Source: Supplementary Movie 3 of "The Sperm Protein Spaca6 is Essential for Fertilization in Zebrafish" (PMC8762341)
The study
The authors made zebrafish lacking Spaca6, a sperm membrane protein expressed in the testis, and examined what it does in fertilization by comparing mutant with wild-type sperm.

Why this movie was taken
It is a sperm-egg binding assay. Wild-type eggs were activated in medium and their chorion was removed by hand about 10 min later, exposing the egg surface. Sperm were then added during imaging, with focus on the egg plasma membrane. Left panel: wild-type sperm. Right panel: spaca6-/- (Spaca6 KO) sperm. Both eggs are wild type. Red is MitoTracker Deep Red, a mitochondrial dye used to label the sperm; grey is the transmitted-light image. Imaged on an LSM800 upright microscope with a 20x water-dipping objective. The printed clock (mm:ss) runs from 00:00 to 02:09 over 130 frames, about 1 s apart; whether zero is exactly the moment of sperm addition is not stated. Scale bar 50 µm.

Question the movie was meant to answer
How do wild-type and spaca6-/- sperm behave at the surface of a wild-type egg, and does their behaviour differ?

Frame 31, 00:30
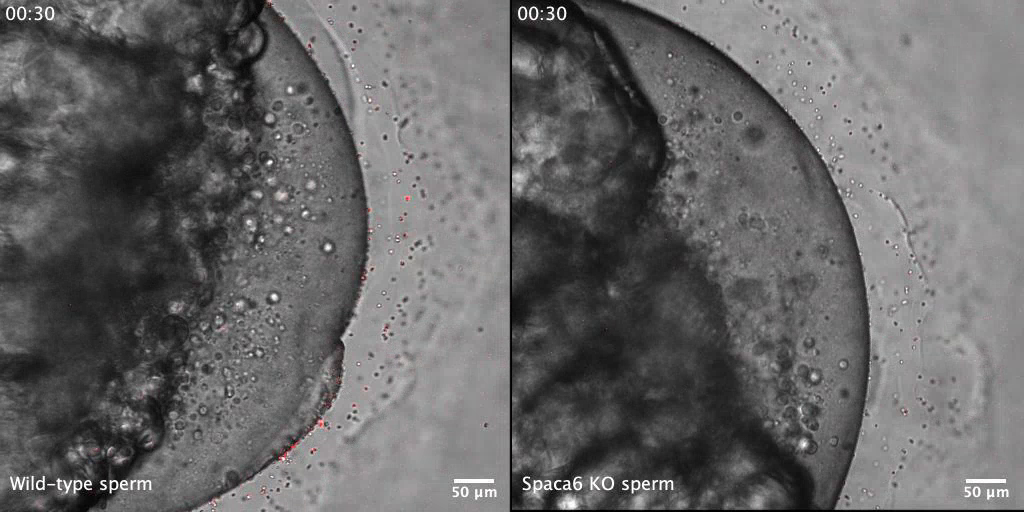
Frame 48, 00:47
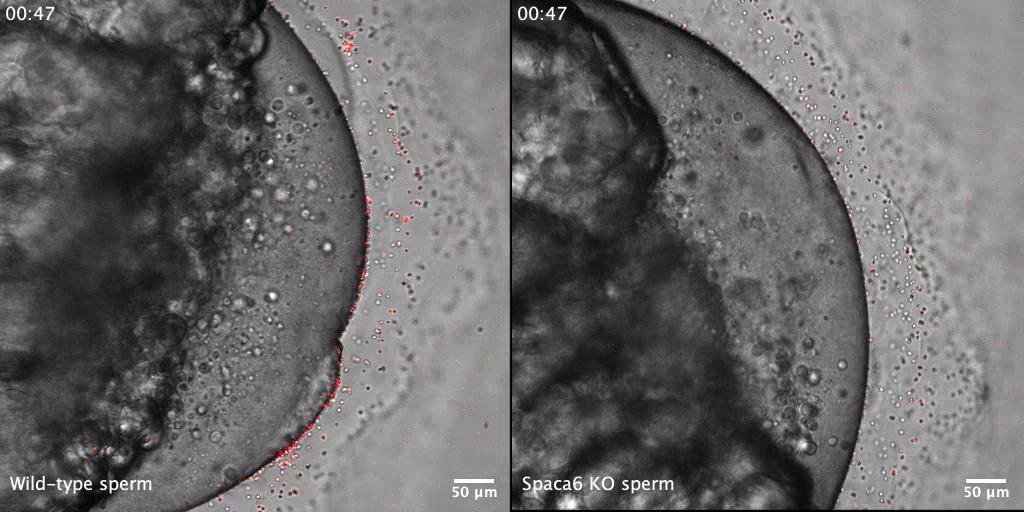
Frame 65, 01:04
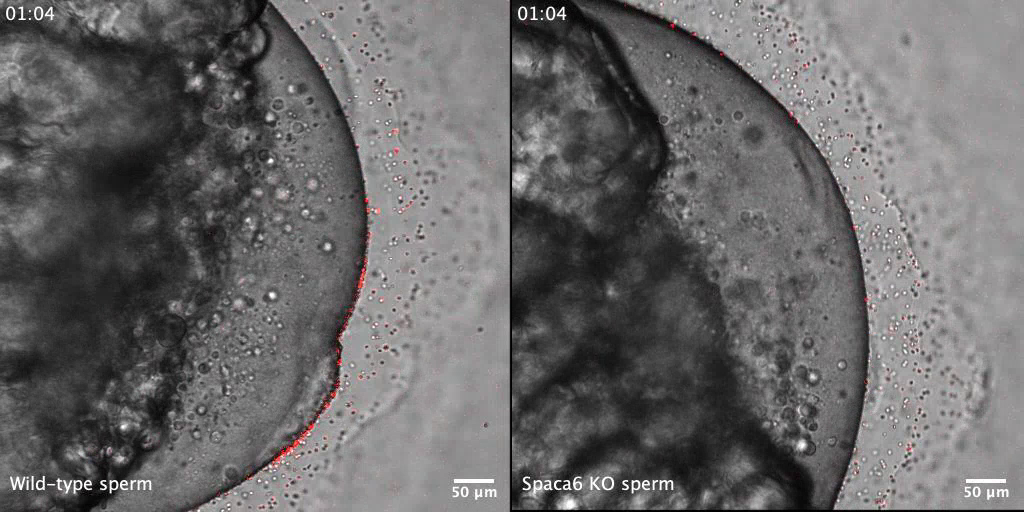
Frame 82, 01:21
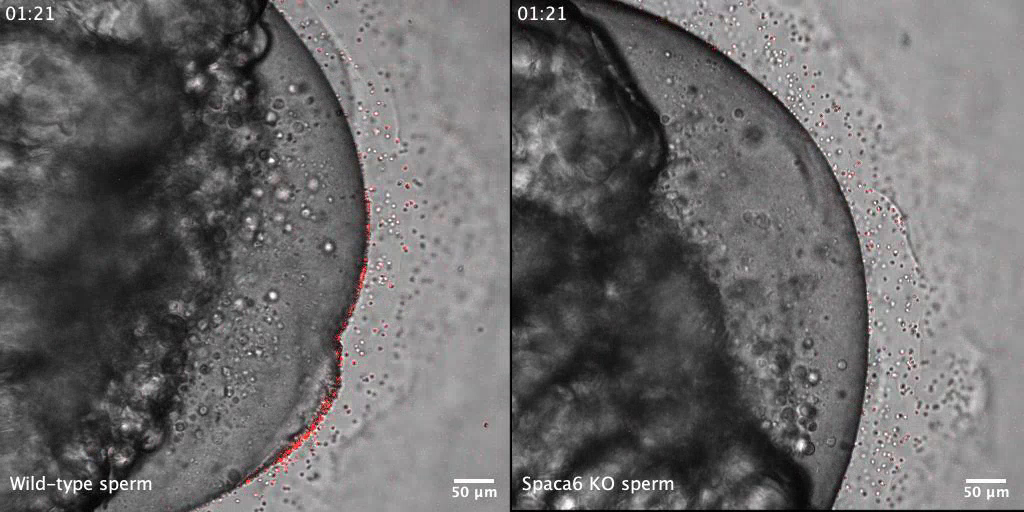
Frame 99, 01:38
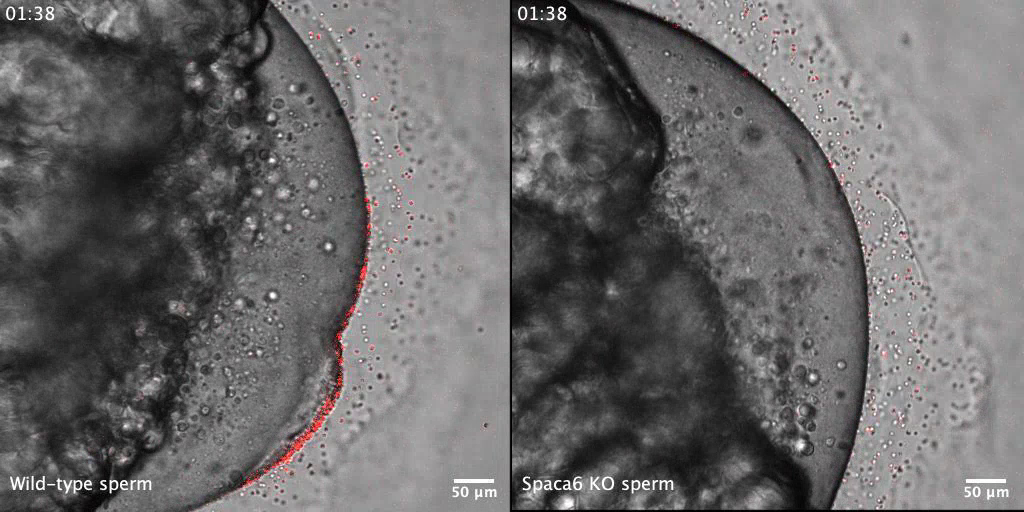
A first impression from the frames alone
Wild-type binding is strongly regional on one egg. Seen: the flank below the fold and the smooth membrane just above it fill with persistent labelled sperm, while the highest part of the edge is visited but keeps almost none through 02:09. Sperm are present beside the bare stretch. Inference: the membrane may differ locally in accessible Bouncer, cortical-granule membrane added after activation, surface coat or residual material. Unequal flow, focal position along the curved surface or dechorionation damage near the fold could also do it. This matters for the comparison because the mutant panel might show a poorly receptive stretch.

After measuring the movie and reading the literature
Sperm stick to only part of egg
On the one peeled zebrafish egg shown with normal sperm, sperm touched the whole visible edge but stayed mainly on a stretch of about 0.4 mm, leaving the neighbouring stretch almost bare; why is untested.

First, the limits. This is 1 of 1 eggs with wild-type sperm, and the cause is untested: nothing marks the animal pole, the receptor Bouncer or the third dimension.

A zebrafish egg normally meets sperm under the micropyle. Here the chorion is off and the paper counts stably bound sperm per 100 µm, without regard to place. The first reader saw that binding is uneven on this egg. It is. Late in the movie about 445 µm of edge, around and below the fold and on the smooth membrane above it, carries 28 persistent red clusters; the adjoining upper 245 µm carries none, and the KO egg carries none along 750 µm. The border is sharp and almost fixed. Transmitted light, which does not need the dye, agrees: persistent texture is 19-71 on the main bound stretch, 1.5-6.7 on the uppermost bare part and -0.9 to 5.7 on KO.

Are sperm simply not arriving? The dense lower flank does receive more sperm, so its density may partly reflect supply. But four bins just above the fold received the same early contact rate as four bare bins (1.2-2.3 against 1.3-2.2) and ended 44-94% covered against 0-7%. Wild-type sperm on the bare stretch therefore mostly touch and leave, resembling KO sperm on their egg, though that is a different egg.

Optics are the strongest non-biological worry. Free sperm beside the bare stretch are red two to three times less often, so the confocal plane may sit differently there. Edge sharpness is similar and the dye-free test agrees, but bound sperm carried out of plane cannot be excluded. The stretch next to the border also gains a few faint sperm late, so the bare zone is low-binding rather than forbidden. At the lower picture edge dye and texture disagree, and I do not claim a second border.

A local difference in surface retention is most likely (about 0.65), but its kind is open: a natural receptor-rich area, damage by the fold, or residue over the bare stretch. The fold existed before sperm came, which makes handling a serious candidate. The first reader's list of causes is thus reasonable, with unequal supply weakened.

Regional sperm binding is textbook in mouse eggs, and Bouncer is said to be enriched at the fish micropyle. Figure 4B shows what appears to be the same bare flank without comment. What is left is one unexplained fish example. It does not overturn the mutant result; it suggests that per-100-µm counts may depend on which stretch is imaged.

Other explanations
1. Optical section or membrane tilt, about 0.2. For: free sperm by the bare stretch are red 2-3 times less often, and late sperm near the border are faint. Against: edge gradient similar, 17-20 against 18-22; transmitted light shows the same loss of persistence. A sloping wall that takes bound sperm out of plane is not excluded without 3D.
2. Uneven supply as main cause, about 0.15. For: the lower flank gets more sperm and may be densest for that reason. Against: bound bins above the fold get no more contacts than bare bins, and mid-movie free sperm density does not correlate with binding (rho -0.10).
3. Fold or peeling damage, 0.25 (within the 0.65). For: the fold is present before sperm and binding is densest on the bulge below it. Against: binding also covers smooth membrane for about 150 px (190 µm) above the fold. The KO egg has no such fold and does not test this.
4. Residual coat or chorion by the bare stretch, 0.2 (within the 0.65). For: a refractile line runs beside it. Against: similar lines lie in the KO panel, sperm pass between line and egg, and the bare stretch extends beyond the line.
5. Natural domain, for example receptor-rich animal-side membrane, 0.2 (within the 0.65). For: Bouncer is stated to be enriched at the micropyle. Against: no pole marked and one egg.
6. Drift, splice or display: rejected; drift about 2 px, edge followed, both stretches are in the same frames.

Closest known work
Nearest: PMC10450504 (opened, passages): the mouse egg surface is not homogeneous; a microvilli-free region over the spindle and a microvilli-rich region that facilitates sperm binding and fusion. Same: binding limited to part of the egg membrane. Differs: mouse, known landmark; here an activated fish egg, no landmark.
PMC10267171 (opened, passages): Bouncer enriched at the zebrafish micropyle and needed for binding, citing Herberg 2018, which I could not read. No map of sperm on a bare egg in the passages read.
PMC8989947 (opened, passages): same assay with dcst2 sperm; per-100-µm counts, no regional statement in the passages read; figures not viewable.
PMC9648739 (opened): only its reference list was relevant (a mouse paper on polarised oolemma).
PMC8488580 (opened) and PMC12530800 (opened): Bouncer and micropyle; nothing on regional binding in the passages read.
Left as new: one example of a sharp bound/bare border on an activated, dechorionated zebrafish egg, cause unknown.

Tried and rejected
A fixed contour was replaced because the upper edge moved out about 5 px. Dwell length and autocorrelation were noisy where sperm are crowded and affected by static texture (one bare WT bin 0.25, KO px 240-320 0.36-0.55), so an odd/even-frame persistence measure was used, with the bound stretch as positive and KO as negative control. In a check the traces beyond the real edge (WT px below about 85 and above about 710, KO above about 600) follow yolk or picture border and were ignored. An advancing binding front was rejected (border moves 14 px in 80 s). A two-sided cap was considered and dropped because dye and transmitted light disagree at the lower edge. Searches for regional binding on denuded fish eggs found nothing direct.

